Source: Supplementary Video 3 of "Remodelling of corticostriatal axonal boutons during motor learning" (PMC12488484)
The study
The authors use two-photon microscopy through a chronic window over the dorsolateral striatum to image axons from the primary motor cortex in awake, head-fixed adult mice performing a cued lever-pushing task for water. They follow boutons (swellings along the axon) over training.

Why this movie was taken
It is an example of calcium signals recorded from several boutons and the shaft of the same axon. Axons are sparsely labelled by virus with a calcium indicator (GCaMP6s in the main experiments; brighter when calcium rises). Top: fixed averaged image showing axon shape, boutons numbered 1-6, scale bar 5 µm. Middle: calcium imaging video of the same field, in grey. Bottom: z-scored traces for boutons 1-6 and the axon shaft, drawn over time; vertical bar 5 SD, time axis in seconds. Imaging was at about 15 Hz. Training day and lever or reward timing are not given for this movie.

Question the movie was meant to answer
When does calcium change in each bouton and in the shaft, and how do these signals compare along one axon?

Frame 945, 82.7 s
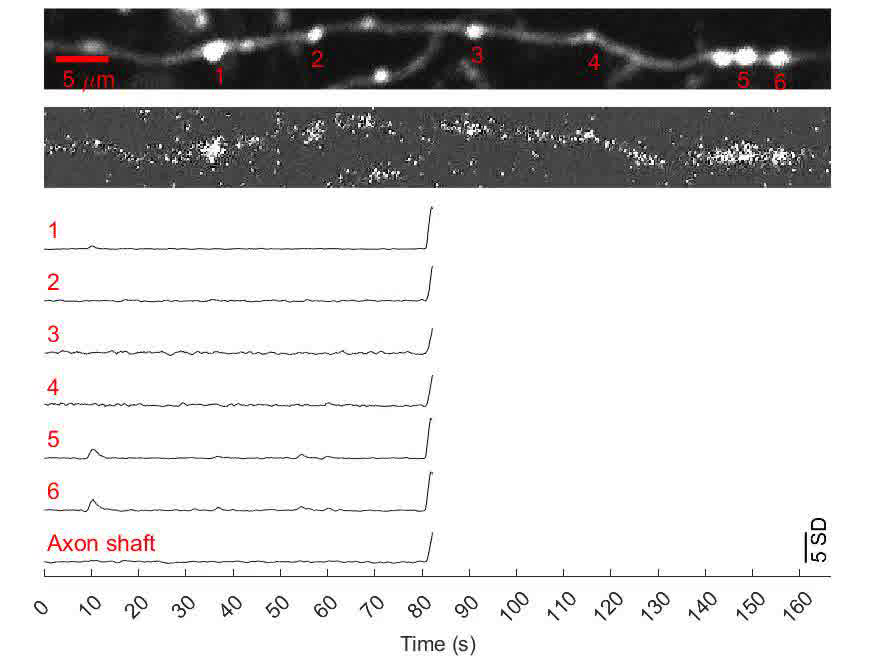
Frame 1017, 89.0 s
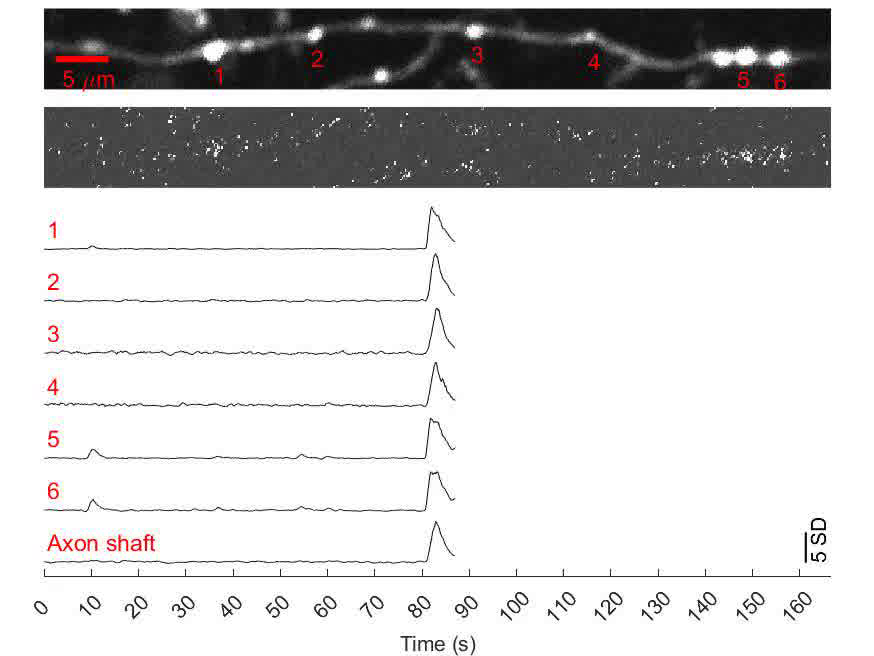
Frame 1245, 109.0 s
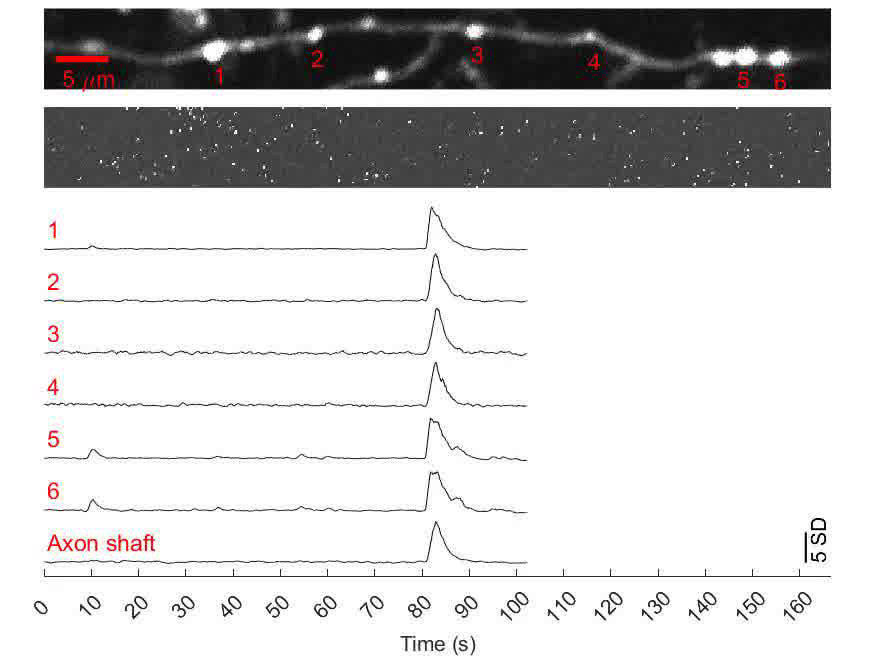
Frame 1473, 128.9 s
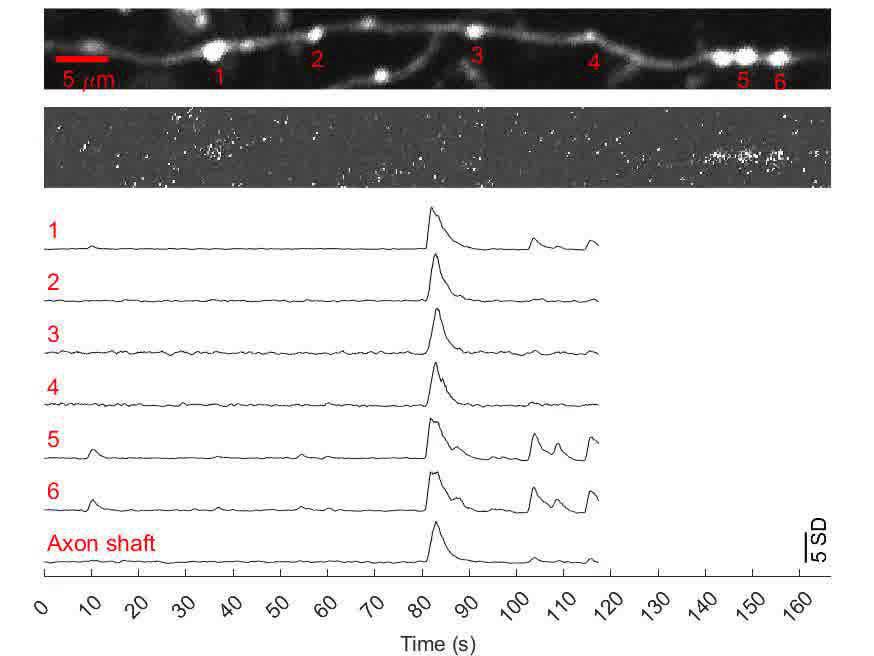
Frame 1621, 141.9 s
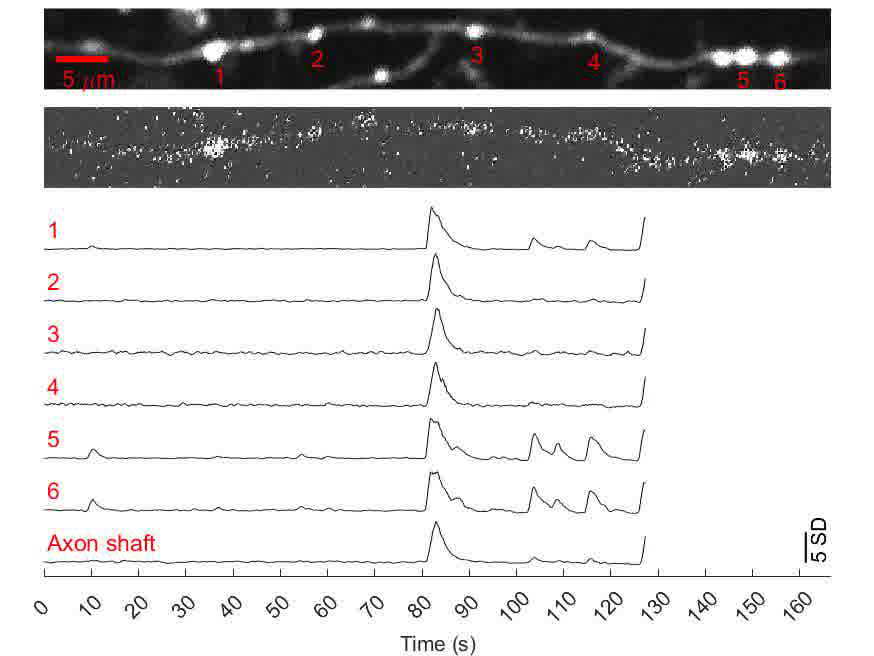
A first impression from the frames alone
Two functional classes of swelling: boutons 2-4 behave like shaft, while 1, 5 and 6 behave as sensitive boutons. Seen: boutons 2-4 share the shaft's late onset, late peak and lack of clear response to small events; near 104 and 116 s the shaft even shows a clearer rise than they do. Boutons 1, 5 and 6 respond earlier and to weaker events although they lie at opposite ends with 2-4 between. Established: calcium entry can differ strongly between boutons of one neuron. Inference: swellings 2-4 may have few calcium channels, be immature or silent, or be strongly inhibited, so shape alone may not identify equally active presynaptic sites. If so, only large bursts would be likely to drive release there. Caveat: 1, 5 and 6 look brightest in the averaged image, so detection could contribute, and the shaft region could include light from nearby boutons.

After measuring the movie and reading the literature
Some boutons ignore small events their neighbours show
Along one motor-cortex axon, a cluster of swellings at one end lights up strongly in small calcium events, a swelling about 27 µm away lights up weakly, and those in between stay almost as dark as the thin shaft until a large event; the paper already plots this difference for what appears to be this same axon.

A cortical axon makes many swellings along its path in the striatum, each usually taken as an output that fires with the axon. The first reader noticed that swellings 2-4 behave like the shaft, while 1, 5 and 6 respond earlier and to smaller events.

The observation holds, for one axon. In six isolated small events, boutons 5 and 6 cross the paper's 1 SD threshold in four, bouton 1 in two, boutons 2-4 in none of 18 chances, and the shaft in none. Two large events reach half-height first in 5/6, then 1, and 0.6-0.85 s later in 2-4 and shaft. Raw pixels along the axon agree: an unlabelled swelling beside 5 behaves like 5, and one between 2 and 3 stays silent. But sites are graded, not two classes, since bouton 1 is intermediate.

The reader's caveats are mostly answered. Noise is below 2% of the large peak everywhere, and bouton 3 is as bright at rest as 5 and 6 yet reacts least, though a crossing axon may add light there and 2 and 4 are dimmer. The small shaft rise comes mainly from the stretch beside 5/6, which the paper's drawn shaft region includes, so it does not show shaft exceeding boutons 2-4.

The cause is untested: no release sensor, synapse marker or receptor block. The test I could run went against the simplest idea. None of four conversions of the 5/6 signal reproduces 2-4. I still slightly favour spikes shared along the axon with different calcium entry per site, because bouton 1, about 27 µm away, answers with 5/6 in five of eight small events; in the other three it shows no clear peak. Local modulation, the paper's suggestion, remains a strong rival. The sliding 30-s baseline may shrink late peaks in busy boutons, but raw pixels of bouton 6 fall too, so it is not the whole answer. Immature, silent or inhibited swellings are only possibilities.

The paper already shows this case. Fig. 1n appears to plot this axon's boutons 1, 3 and 5 and marks these events present or absent; Extended Data Fig. 7a plots bouton 2, bouton 5 and shaft. The text reports about 35% of bouton peaks without a shaft peak. The parts I read do not describe a shaft-like subset or onset order. Size-independent variation in calcium entry along one axon is known in culture (PMC3457933). The other movie opened shows graded differences but no shaft-like group. What is left is a modest ranking on one axon.

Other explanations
1. Local modulation, about 28%: small events generated or boosted at 5/6 and 1, or damped at 2-4, by receptors on the axon (paper's proposal). FOR: 0 of 18 threshold crossings in 2-4, 4 of 4 shared-signal models fail, bouton 1 lacks a clear peak in 3 of 8. AGAINST: bouton 1, about 27 µm away, responds together with 5/6 in 5 of 8. Not tested.
2. Different axons, about 8%: 5/6 and 1 partly belong to another correlated axon. FOR: crossing axons exist; one near bouton 3 is active alone at the start. AGAINST: in large events one continuous process lights, side branches do not.
3. Detection or brightness alone, about 5%. AGAINST: noise under 2% of the large peak; bouton 3's resting display level (81) is at or above 5 (80), 6 (77) and 1 (79). This brightness argument rests on 1 of 3 boutons: 2 and 4 are dimmer (75, 73), and bouton 3 may include light from the crossing axon.
4. Immature, silent, low-channel or inhibited swellings at 2-4: a sub-reading of the main explanation or rival 1; untested.
5. Shaft region contaminated by bouton light: real but small; explains the shaft bump (0.17 beside 5/6), not the likeness of 2-4 to the rest of the shaft.

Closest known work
Nearest: PMC12488484 (source, opened): apparently the same axon and events, same bouton-versus-shaft contrast. Left as new: only the ranking 5/6 > 1 > 2-4 and the 0.6-0.85 s later half-rise of 2-4 and shaft in 2 measured large events.
PMC3457933 (Ermolyuk 2012, passages read): in cultured hippocampal neurons spike-evoked calcium varies among boutons of one axon, independent of bouton size, through influx rather than buffering. Differs: culture, evoked spikes, no shaft comparison in the passages read.
PMC3542534 (Ariel 2013, passages read): bouton variation in release probability, vesicle pool and channel types in culture.
Seen only as search openings: PMC11195117 (the preprint), PMC5792425 (bouton size, visual cortex), PMC10616905 (fly boutons).

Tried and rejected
- First digitisation mixed neighbouring traces; replaced by a check.
- Linear, threshold, power and static Hill maps from 5/6 to 2-4: 4 of 4 failed.
- Brightness or noise as sole cause: rejected, with the bouton 3 caveat.
- The fixed-window size at 109 s is unreliable because its baseline lies on the decay of the 104 s event; peak heights used instead.
- Supplementary Video 4: first tracking failed; second has artefacts, worst on day 14, used only for day 2 and roughly.
- Event-10 pixels have 2 frames and the crossing axon glows near bouton 3; not used.
- Searches for silent or shaft-like boutons in vivo gave no direct match.

